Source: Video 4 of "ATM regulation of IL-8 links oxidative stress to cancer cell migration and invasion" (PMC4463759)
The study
The authors use cultured human metastatic breast cancer cells, mainly the MDA-MB-231 line, which carries mutant p53. They deplete proteins by siRNA, or treat cells with drugs, and test what the DNA damage response kinase ATM and mutant p53 do in proliferation, migration and invasion.

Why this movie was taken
It follows single cells directly, so that movement can be assessed separately from proliferation. These MDA-MB-231 cells were treated with siRNA against ATM; companion movies show control siRNA (Video 3) and mutant p53 siRNA (Video 5). Single panel, greyscale; no fluorescent marker is described. The coloured dots and lines (green and red here) are not stains: they are paths of individual cells, tracked manually in ImageJ and drawn on the images. Images were taken every 15 min for 6 h on an Olympus FV1000 confocal microscope; the file has 25 frames. No clock or scale bar is visible in the frames supplied.

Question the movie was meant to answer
How do individual ATM-depleted cells move over 6 h, in speed and path length, compared with control cells?

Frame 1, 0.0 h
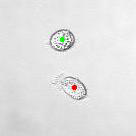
Two isolated MDA-MB-231 cells sit on open substrate with no neighbours touching them, so any displacement will reflect each cell's own motility rather than crowding or division. These mesenchymal-like breast cancer cells normally crawl singly. Actin polymerisation, driven largely by Rac and Arp2/3, pushes out a thin lamella, integrin adhesions grip the substrate, and myosin II contraction pulls the body and rear forward. ATM is best known as the kinase that signals DNA double-strand breaks. Here siRNA has been used to deplete it, to ask whether these mutant-p53 cells need it to move; the frame itself cannot show how complete the knockdown is.

The two cells start in different states. One is nearly round with a sharp, dark rim and no clear leading edge, which suggests it is weakly spread and unpolarised, although a cell rounding for mitosis could look similar. The other is oval, with a faint, ragged fringe at one end and a smooth, well-defined opposite edge. The fringe is probably a thin lamella or ruffles, making that end the likely front, but it could instead be trailing retraction fibres, and compression blurs such fine detail. The tracking dots mark only starting positions, so speed and direction are still unknown.

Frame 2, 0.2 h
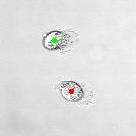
Both ATM-depleted cells are reshaping their edges within one 15-min interval, so the actin cortex and adhesions are active, but neither cell has yet settled into steady crawling. The upper cell has broken its round symmetry. Its body shifted by roughly a third of its diameter, while a ragged fringe appeared on the opposite side, reaching slightly past the cell's old edge. That reach favours a newly extended lamella or ruffles over membrane simply left behind, though retraction fibres could contribute. The small bulge on its smooth side may be a bleb, where myosin-driven pressure pushes membrane off the cortex. This spreading makes mitotic rounding less likely.

The lower cell has withdrawn most of its earlier fringe and rounded up, with a fainter fringe now at the other end. Its body moved only slightly, mostly sideways to that first fringe, so my guess that the fringe marked its front is not supported. Competing protrusions probably explain this, but one step cannot show whether ATM loss slows movement.

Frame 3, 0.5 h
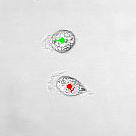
The upper ATM-depleted cell has reversed: its body moved about 0.4 of a diameter into the area its fringe covered at 0.2 h, almost cancelling its first step. A fainter fringe now lies over the ground just vacated. The earlier fringe therefore held a usable grip, either as a lamella that pulled the body forward or as old attachments that drew it back. Being round again, the cell probably still lacks a stable Rac-driven front. Such back-and-forth movement adds path length with little net displacement.

The lower cell has become teardrop-shaped, with a broad, faint arc ahead of its blunt end and a narrow tail ending in a fine thread. Its body moved about a fifth of its length, roughly toward the blunt end. This suggests a lamella in front and a contracting, still-attached rear, so the end I first called the front is leading for now, though one step cannot show that this polarity will last. ATM-depleted cells can evidently still polarise and move, but comparing their speed needs the control.

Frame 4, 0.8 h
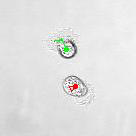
Both ATM-depleted cells have changed direction again, so they can generate force and move, but neither holds a stable front. The lower cell has reversed. Its tail and thread have been absorbed into a rounded oval body, the broad arc at its blunt end has gone, and arcs, probably a lamella or ruffles, spread again beyond the former tail. Most of the ground they take was already held by a fringe at 0.2 h, so this end is being reused rather than explored for the first time, possibly with help from attachments left there. The body moved about a fifth of its length that way. Probably the blunt-end protrusion collapsed and Rac-driven actin assembly restarted at the other end.

The upper cell moved nearly half a diameter toward its neighbour, without touching it. Its body is smaller with a thicker, darker rim, suggesting a taller, contracted cell. The fringe behind lies mainly over its old footprint, favouring retraction over forward lamellar pull; early mitotic rounding is possible again. Stage drift could contribute to the sideways shift both cells share.

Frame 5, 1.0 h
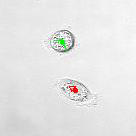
The upper ATM-depleted cell has reversed again and relaxed. It moved almost half its previous diameter away from its neighbour, back onto the ground its fringe had covered and close to its 0.5 h position. Its body is also broader with a thinner rim, as expected if cortical myosin tension eased and the cell re-spread. That makes the early mitotic rounding I raised at 0.8 h unlikely. The fringe had evidently kept some grip, and the cell was probably drawn back along those attachments, again adding path length with little net displacement.

The lower cell has flattened into a spindle. The fringe beyond its former tail persists and reaches farther, while the opposite end has also tapered outward past its old edge. Its centre barely moved, so opposing protrusions are probably pulling against each other. It can clearly spread and adhere, but has not committed to one front. The two cells moved in different directions, so shared stage drift cannot explain this step.

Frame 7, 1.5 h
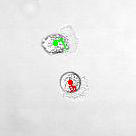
The lower ATM-depleted cell first stretched further, then rounded up within one 15-min step. At 1.2 h it was a longer spindle with a fringe reaching out from the end facing away from its former tail. By 1.5 h both ends had been withdrawn into a compact, dark-rimmed sphere. Its speckled fringe lies largely over the old footprint, so it is probably retraction fibres. Opposing adhesions probably gave way under myosin tension. The body moved about a third of its diameter toward its neighbour, obliquely to the spindle's axis, so neither end clearly won. Mitotic rounding is also possible; quick respreading would argue against it.

The upper cell barely moved at first, then became oval and shifted about 0.3 of a diameter away from a broad, faint arc. The arc reaches slightly past the cell's earlier edge, favouring a newly spread lamella over membrane merely left behind. If so, the body may follow it back, as happened after 0.2 h, but its opposite, pointed end could instead be a new front.

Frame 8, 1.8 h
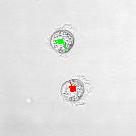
Both ATM-depleted cells have reversed again within one 15-min step, so their last moves added path length but little net displacement. The upper cell lost its oval, pointed shape and became round, moving about 0.3 of a diameter onto the ground its broad arc had covered. That supports the arc as an adherent lamella that drew the body back, and argues against the pointed end as a new front. A thin fringe still lies around parts of the cell, so it has not let go of the substrate completely.

The lower cell moved about a third of a diameter away from its neighbour, undoing most of its previous step. Its body is slightly broader and its dark rim thinner, suggesting that cortical myosin tension eased. This weakens mitotic rounding, but the cell is still round, so it is not excluded. A fringe persists along the same flank and reaches slightly farther, probably mixing retained fibres with new ruffles. The cells moved in different directions, so stage drift cannot explain both steps.

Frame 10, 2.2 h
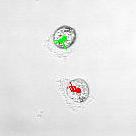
Both ATM-depleted cells paused and then moved: over the first 15 min their bodies barely shifted, and over the next each moved about a fifth to a quarter of a diameter. During the pause, the lower cell spread its fringe from one flank to almost all the way round, probably a thin lamella with no dominant front. Its body then moved sideways over ground the flank fringe had covered at 1.8 h, leaving the fringe mainly behind it. Grip on that side probably won, and the broad fringe and thin rim further weaken mitotic rounding.

The upper cell instead contracted during its pause. Its rim darkened and its body shrank slightly, as expected if cortical myosin tension rose. It then became oval and moved away from its neighbour. The fringe behind it reaches beyond the earlier body edge, so it probably includes spread lamella as well as retraction fibres, and could draw the body back again. A fixed speck at the field edge did not share the cells' sideways movement, so drift is unlikely to account for it.

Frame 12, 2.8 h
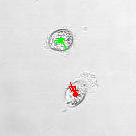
Both ATM-depleted cells are still switching direction. The lower cell has moved its protrusive activity to the opposite side. By 2.5 h its flank fringe had mostly gone and it was oval, with fringe around a narrowed end facing away from its neighbour. Within the next 15 min it spread a broad fan from the other end, onto ground its body had not occupied in this interval. That reach makes the fan a new lamella rather than retraction fibres, probably driven by Rac and Arp2/3. The rim fades where the fan begins, suggesting a thinner cell edge there. Yet the body shifted slightly away from the fan, so the lamella is not yet pulling it. Elongation and renewed spreading make the earlier possibility of mitotic rounding very unlikely.

The upper cell drifted back in two small steps, about 0.2 of a diameter overall, onto ground its fringe had covered, as anticipated at 2.2 h. Its rim thinned, so cortical myosin tension probably eased as remaining adhesions drew it back.

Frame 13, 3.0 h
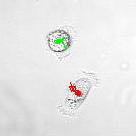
The lower ATM-depleted cell has stretched into a flattened spindle, its body now occupying part of the ground its fan covered at 2.8 h. The fan was therefore probably an adherent lamella into which cytoplasm flowed, and fine arcs persist ahead of it. The opposite end, rounded 15 min ago, has also spread a new fringe past its old edge. With protrusions at both ends, the cell's centre moved only about a tenth to a fifth of a diameter. The dark rim has largely faded, as expected when a cell flattens onto its substrate. This resembles the opposed-front spindle of 1.0–1.2 h, which ended in collapse rather than migration.

The upper cell became smaller and rounder, with an uneven, beaded rim, possibly from cortical contraction or small blebs. It shifted about a tenth of a diameter. A short tuft now reaches toward its neighbour beyond the earlier fringe, so it is probably a new protrusion, though it has not pulled the body that way.

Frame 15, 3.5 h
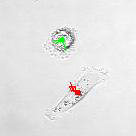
The lower ATM-depleted cell keeps extending both ends at once, so its strong protrusive activity yields almost no displacement. Over two similar steps it lengthens by about a third from fringe tip to fringe tip, while its tracked centre hardly moves. Each fringe reaches new ground, so both are probably active lamellae gripping the substrate. The body between them thins, its sides are drawn taut, and dark granules spread along it, as expected if cytoplasm and organelles flow outward. The end nearer its neighbour carries the broader fan and could become the front, but it has not won. The 1.0–1.2 h spindle had collapsed by the next frame; this one has lasted longer, so its adhesions are probably firmer.

The upper cell moved about 0.15–0.2 of a diameter, mostly in the first step and not toward its 3.0 h tuft, which had shrunk back by 3.2 h and so did not become a front. By 3.5 h its rim is thicker on one side and speckled fringe lies on the other, probably retraction fibres with some ruffles or small blebs.

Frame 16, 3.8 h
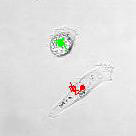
The lower ATM-depleted cell's tug-of-war has begun to resolve, and it now moves along its own axis. The broad-fan end has reached new ground while the opposite end has narrowed and pulled back, and the dark granules and tracked centre have shifted the same way, the centre by about a tenth of the cell's length. Rear adhesions probably released as myosin contracted, while Rac-driven actin assembly continued in front. This supports my 3.5 h suggestion that the fan end could become the front. The fan has also lost its neighbour-facing corner and swung outward, so the lamella is being steered as well as extended. One step does not show persistence.

The upper cell moved about 0.2 of a diameter onto ground covered by its speckled fringe, which therefore probably kept enough grip to draw the body in. A faint arc now marks the old opposite edge, probably membrane left adherent there, which could support another reversal.

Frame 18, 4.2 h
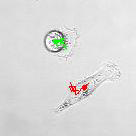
The lower ATM-depleted cell released its rear, then partly took the step back. By 4.0 h its narrowed end had pulled in by roughly a quarter of the cell's length, leaving faint membrane on the substrate, and its centre moved toward the fan. This fits rear adhesions yielding to myosin tension. By 4.2 h a narrow rear had re-extended over that remnant and the centre had slipped back about two-thirds of its step, probably because some attachments held and cytoplasm refilled them. The fan meanwhile reached new ground beyond a thinner neck, so polarity persists better than the centre's path implies.

The upper cell barely moved at first, then contracted into a smaller sphere with an even, thick rim, shifting about 0.3 of a diameter away from a broad fringe. The fringe covers the old footprint and reaches slightly past it, so it probably mixes retained membrane with spread lamella. The body did not simply follow the earlier arc, giving my predicted reversal little support. Mitotic rounding is possible again.

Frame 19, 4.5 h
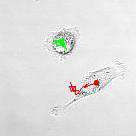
The lower ATM-depleted cell has made its clearest forward step so far. Its tracked centre moved about a sixth of the cell's length toward the fan, more than regaining what it lost by 4.2 h. The thin neck behind the fan has filled into a broad body while the former rear body has drained to a thread, so cytoplasm and probably the nucleus were driven forward by myosin contraction. The front gained only a little ground, and the tail still ends in a small splayed foot reaching slightly past its old tip. The rear has therefore not released, and the cell could still snap forward or be pulled back.

The upper cell moved about 0.4 of a diameter onto its fringe, again probably drawn by surviving adhesions. Its even rim has thinned and broken up, and fringe now lies on most sides, suggesting respreading and weakening the mitotic rounding raised at 4.2 h. Both bodies moved in a similar direction, but the lower cell's anchored tail argues against drift.

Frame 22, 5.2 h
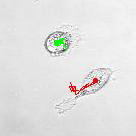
The lower ATM-depleted cell is being pulled both ways by its two ends, so a long path brings almost no net displacement. At 4.8 h its fan had collapsed to a point and its centre had slipped back about a fifth of the cell's length. The tail thread had refilled with granular cytoplasm, so the rear adhesions held while the front gave way. By 5.0 h a new ruffled fan, probably Rac-driven, had regrown at the same end, and over two steps the body returned almost to its 4.5 h position. The second fan has now gone too, leaving a rounded front with a thin fibre and a pale, flattened tail still attached. The cell therefore remembers its axis better than it maintains its front.

The upper cell respread slightly and barely moved, which further weakens mitotic rounding. It then shifted about 0.2 of a diameter onto ground held by a spiky tuft, probably drawn by its adhesions, leaving a fringe behind.

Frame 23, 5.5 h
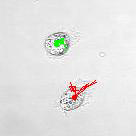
The lower ATM-depleted cell has lost its tug-of-war at the front and recoiled onto its tail. In one 15-min step, the largest so far, its tracked centre moved back more than a third of the cell's previous length, more than the width of its new, compact body. That body covers much of the ground held by the pale tail at 5.2 h, with dark granules gathered inside. The front adhesions therefore probably gave way under myosin tension while the tail's grip held, and cytoplasm flowed back into it. The fan end that looked like the emerging front at 3.8 h has not held that role; whether a front can form there again is open. Short spikes around the body are probably retraction fibres mixed with new protrusions. The track is back near its early cluster, so hours of movement have brought little net displacement.

The upper cell barely moved. Its rim thinned and broke up on the side away from its fringe, possibly through eased cortical tension or small blebs, and the fringe receded. Its stillness argues against stage drift as the cause of the recoil.

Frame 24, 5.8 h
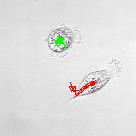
The lower ATM-depleted cell has reversed its recoil and sprung back along the same axis. Its tracked centre moved about one compact-body width toward the former fan end in 15 min, regaining most of the distance lost by 5.5 h. The round body is now a broad spindle, with a splayed, probably Rac-driven lamella ahead of it, beyond anything the cell covered at 5.5 h, and only a thin tail over its former position. The tail's grip therefore weakened or stretched, probably as myosin tension pulled the body toward the new front, but the remaining tail shows that it has not let go entirely. Front attachments too fine to see may have survived the recoil and guided the return. The fan end's polarity collapses but recurs in the same place.

The upper cell moved about 0.2 of a diameter toward its earlier fringe, and new arcs extend past its old edge on that side. A fixed speck at the field edge stayed still, so neither cell's step is stage drift.

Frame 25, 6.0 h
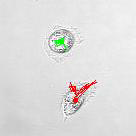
The lower ATM-depleted cell has reversed again and contracted back onto the site it held at 5.5 h. Its tracked centre moved about one compact-body width in 15 min, slightly less than the 5.2–5.5 h recoil. The fan has collapsed, leaving sparse fringe, probably retraction fibres, on the vacated side, so front adhesions probably failed under myosin tension. Much of the granular, compact body lies beyond the tip of the thin 5.8 h tail, but nearly nine-tenths of its present footprint was already covered by the cell at 5.5 h. It is therefore reoccupying old ground rather than advancing, probably drawn back by fine attachments left there, although new protrusion over that ground could have helped. A fine process points on from the far end. Over the last 45 min the cell has shuttled between two places it already gripped.

The upper cell rounded and shifted only about 0.1 of a diameter, but its fringe now spreads nearly all round, with no dominant front.

By the end, the upper cell's whole track fits within its own body, and the lower cell's is mostly doubled back. Both cells generate force without sustaining direction; only the control can show whether ATM loss causes this.

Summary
MDA-MB-231 cells normally crawl by pushing out an actin-driven lamella, gripping through integrins and pulling the rear forward with myosin II. Both ATM-depleted cells appear to retain these force-generating steps but rarely coordinate them into sustained travel. The upper cell stayed round or oval, moving back and forth in steps of up to about half a diameter, often onto ground its fringe had held. At 6.0 h it was about a tenth of a diameter from its start.

The lower cell changed shape more. It formed a spindle at 1.0–1.2 h, rounded by 1.5 h, then spread a fan at 2.8 h and stretched at both ends until 3.5 h. It advanced toward the fan by 4.5 h, almost one original body length from its start. Repeated front collapse and regrowth followed, with large reversals at 5.5, 5.8 and 6.0 h, the last returning it to the ground it held at 5.5 h. It finished less than half a body length from its start. Neither cell divided.

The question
The movie, set beside the control siRNA movie (Video 3), suggests that ATM-depleted cells roam less, but two cells per condition cannot establish it. Distances here are in diameters of a round cell, assuming the same magnification. Over 6 h the ATM-depleted cells' tracks were about 4 (upper) and 8 (lower) diameters long, against about 9 for each control cell. Before the control cells' long contact, up to 3.25 h, the paths were about 2.5 against 5 diameters, and the farthest reach from the start was under half a diameter against 1 to 1.5. From 3 to 6 h, however, the lower cell's back-and-forth path was as long as or longer than the controls', so ATM-depleted cells can still move fast.

Low persistence is not special to ATM loss: the control cells also double back. Their large final displacement, about 3 diameters each, rests on the two cells having passed one another during close contact around 3.5–4.2 h, where their identities are hard to follow. The mutant p53 siRNA cells (Video 5) moved least, with paths of about 3 diameters and net displacement of about a quarter of one. Part of such short-step paths, including the upper cell's, is probably manual centring error. A fixed speck shows no stage drift of note from about 2.2 h. Without a scale bar, speeds cannot be given in micrometres, and knockdown is not shown here.

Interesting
1. The lower cell reset its axis once, then reused the same ground. Its spindle turned by roughly a right angle between 1.0 and 3.0 h, after rounding, yet a front regrew along the same axis after the 5.5 h recoil, and at 6.0 h nearly nine-tenths of the cell lay on its 5.5 h footprint. Surviving adhesions or microtubules might store direction. I am confident of the reoccupation, unsure of the cause. Image paxillin and microtubules, then perturb each during recoil.

2. The lower cell repeatedly kept two gripping ends (1.0–1.2, 3.0–3.5 and 4.5–5.2 h). Control cells also show fringes at both ends at times, and the mutant p53 siRNA cells kept two for most of 6 h, so this is not a mark of ATM loss by itself. In MDA-MB-231 cells the Rac1–PAK–RhoA network can switch in a bistable, history-dependent way (PMC4802415), so competing fronts might reflect local Rac and Rho states that flip; this is a guess. Compare Rac/RhoA biosensors and adhesion lifetimes across the three conditions, with siRNA-resistant ATM rescue.

3. The two cells differed persistently, one round and nearly confined, the other stretching. Uneven knockdown, cell-cycle stage or weaker adhesion could be responsible. With two cells, this is only suggestive. Track many isolated cells with a cell-cycle reporter, then stain the same cells for ATM and adhesion proteins.

